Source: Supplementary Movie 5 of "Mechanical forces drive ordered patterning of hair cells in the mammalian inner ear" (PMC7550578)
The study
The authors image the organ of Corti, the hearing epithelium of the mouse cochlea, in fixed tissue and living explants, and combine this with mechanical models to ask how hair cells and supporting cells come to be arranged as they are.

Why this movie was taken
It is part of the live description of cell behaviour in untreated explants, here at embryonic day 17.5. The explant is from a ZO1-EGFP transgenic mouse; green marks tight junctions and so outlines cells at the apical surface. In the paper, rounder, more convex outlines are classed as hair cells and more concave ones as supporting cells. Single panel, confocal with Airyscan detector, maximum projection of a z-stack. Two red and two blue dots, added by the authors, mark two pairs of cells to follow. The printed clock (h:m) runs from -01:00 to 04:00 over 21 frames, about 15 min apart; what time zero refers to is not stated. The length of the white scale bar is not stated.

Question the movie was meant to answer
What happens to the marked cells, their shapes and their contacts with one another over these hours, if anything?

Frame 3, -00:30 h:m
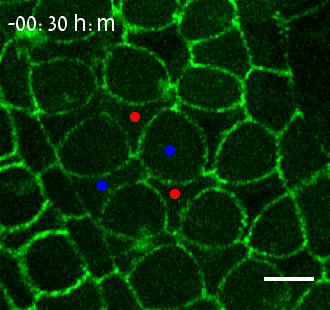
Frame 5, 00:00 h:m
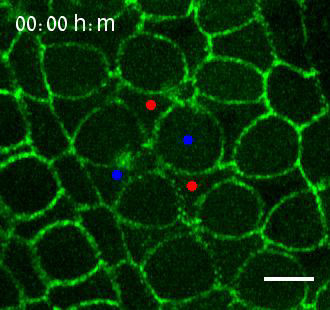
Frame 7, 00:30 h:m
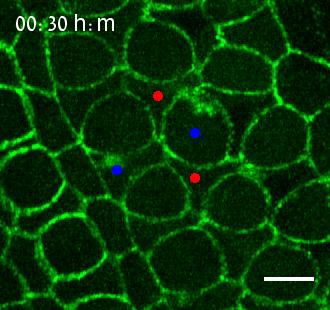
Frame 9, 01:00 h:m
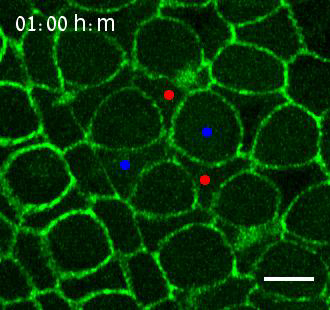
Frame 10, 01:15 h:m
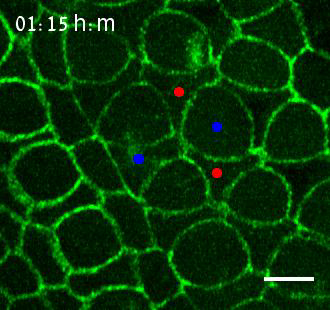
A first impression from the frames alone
The neighbour exchange shrinks slowly, then stalls with a very short new contact. Seen: the contact between the blue-marked supporting cell and hair cell shortens over about two hours to near a point at 02:15. From 02:30 a short ZO1 link lies between the red-marked cells and is still short at 04:00. Other short ZO1 links between nearby hair cells, such as the one between the oval hair cell and the hair cell lateral to the marked one, also keep a similar small length through most of the movie. Known: in many epithelia a completed T1 exchange goes on to lengthen the new junction. Inference: junction length here may be limited by the distance between stiff, round hair cells, so a stub could be the normal end state rather than an unfinished exchange.

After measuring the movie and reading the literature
Cell swap leaves a very short new contact
In one cell swap in a mouse inner-ear explant, two supporting cells meet after a third slowly loses its contact with a hair cell, and their new contact stays about half a micrometre long for the 1.5 hours that were filmed afterwards.

What could not be tested comes first. The claim that a short stub is the normal end state needs longer filming, a population of comparable links, or laser cuts. Longer filming, raw stacks and cuts are not available here. I tried twice to measure a population in Movie 2; both methods failed their own controls and are discarded. So the end-state claim remains open.

What is seen is one exchange in one movie. The blue supporting cell begins with a border of about 3 um on the blue hair cell and loses it almost linearly, at 0.76 +/- 0.11 um/h, until it is gone at 02:15. That takes over three hours, longer than the first reader said. The two red supporting cells then touch. Their contact measures 0.5-0.8 um in 6 of 7 frames and is near zero in the seventh. No growth is detected over 1.5 h, though the uncertainty (-0.14 +/- 0.48 um/h) allows slow growth. Several frames depend on the smoothing used.

The conspicuous vertical late link is a different contact, between the blue supporting cell and the lower red cell. It roughly doubled to about 2 um and then levelled off. The red-red contact is only part of the short bar above it.

Does the gap between hair cells set the length? Red-red plus the remaining piece of that bar is 12-17 px, close to the 11.5-14 px gap, so the gap plausibly sets a ceiling. Red-red takes less than half of the bar in 7 of 7 frames, so the gap alone does not explain its length. Against even the ceiling, frame 16 exceeds the gap, and the gap widened during the movie.

The reader's support from other links fails in the one comparator I could measure: it lengthened from 0.8 to at least 1.7 um as its own gap widened. Link and gap share end points, so this agreement is partly built in. The link the reader named was too noisy.

In the only other exchange measured, Movie 3 at E15.5, the new contact grew and then shortened somewhat. Age and cell type differ, so this is not a stage comparison.

The source paper is the nearest known work. Fig. S3c labels this event a T1, with the red pair just touching at 3 h; Figs 2 and 5 give intercalation rates and area ratios, not contact lengths. Exchanges that reverse or stall are known elsewhere. What is left as new is a length trace for one event. Cause, whether spacing, tension or mere incompleteness, is inference.

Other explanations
1. Unfinished or reversible exchange (40% that later frames would change it by more than 0.5 um; may coexist with the reading above). For: 7 frames only, frame 19 near zero, reversible exchanges in fly notum. Against: no trend. The interval still allows growth up to about 0.34 um/h.
2. High supporting-cell junction tension keeps the contact short (25%). For: assumed in the paper's model and consistent with blebbistatin lowering the hair-cell to supporting-cell area ratio, n = 3. Against: one neighbouring supporting-cell link lengthened over the same hours. No recoil data.
3. A four-cell corner drawn out by projection or limited resolution (15%). For: maximum projection, small length, frames 14, 17, 19 and 20 sensitive to smoothing or near zero. Against: two separate vertices visible by eye in several frames, and the authors' 3 h segmentation has the red pair touching.
4. Drift or bleaching as cause of the length trend: unlikely; lengths are internal to a frame.

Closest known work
PMC7550578 (opened), nearest: the same event, labelled T1, with the short end contact visible in its segmentation, and short supporting-cell junctions stated. Left as new: the length-time trace of this one event and the under-half-gap measure.
PMC5703647 (opened): fly notum; exchanging contacts fluctuate and may reverse, so new contacts need not extend. Differs: tissue and time scale.
PMC11500814 (opened): model with T1s stalled as fourfold vertices. Differs: here two vertices have already separated.
PMC12419656 (opened): fixed organ of Corti, four-cell vertices counted as a sign of intercalation; no contact dynamics in the passages read.
PMC5023662 and PMC9773838 (opened): adhesion and nectin in the mosaic; no exchange dynamics in the passages read.
PMC4775222 (abstract only): fly contacts elongate in pulses, the contrasting case.

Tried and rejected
Population of short links in Movie 2 by free watershed: 0 links from 12 and 6 mostly wrong hair cells; in the main movie it also missed the marked contacts. Hair-cell gaps by ring template: median zero gap, and 12 of 19 pairs under 0.8 um in main frame 3 where visible gaps exist, so it fails its control. Both discarded. Rejected as claims: that comparator links are constant; that the long vertical late link is the red-red contact. Segmentation failures: frames 5 and 12 throughout, frame 17 at some smoothings, frames 4, 10, 20, 21 for the right-hand comparator. A check gave 7.9 px and a check 15.3 px for the vertical link in frame 10. Movie 3 differs in age, cell size and cell type, so it shows only that growth can be detected.

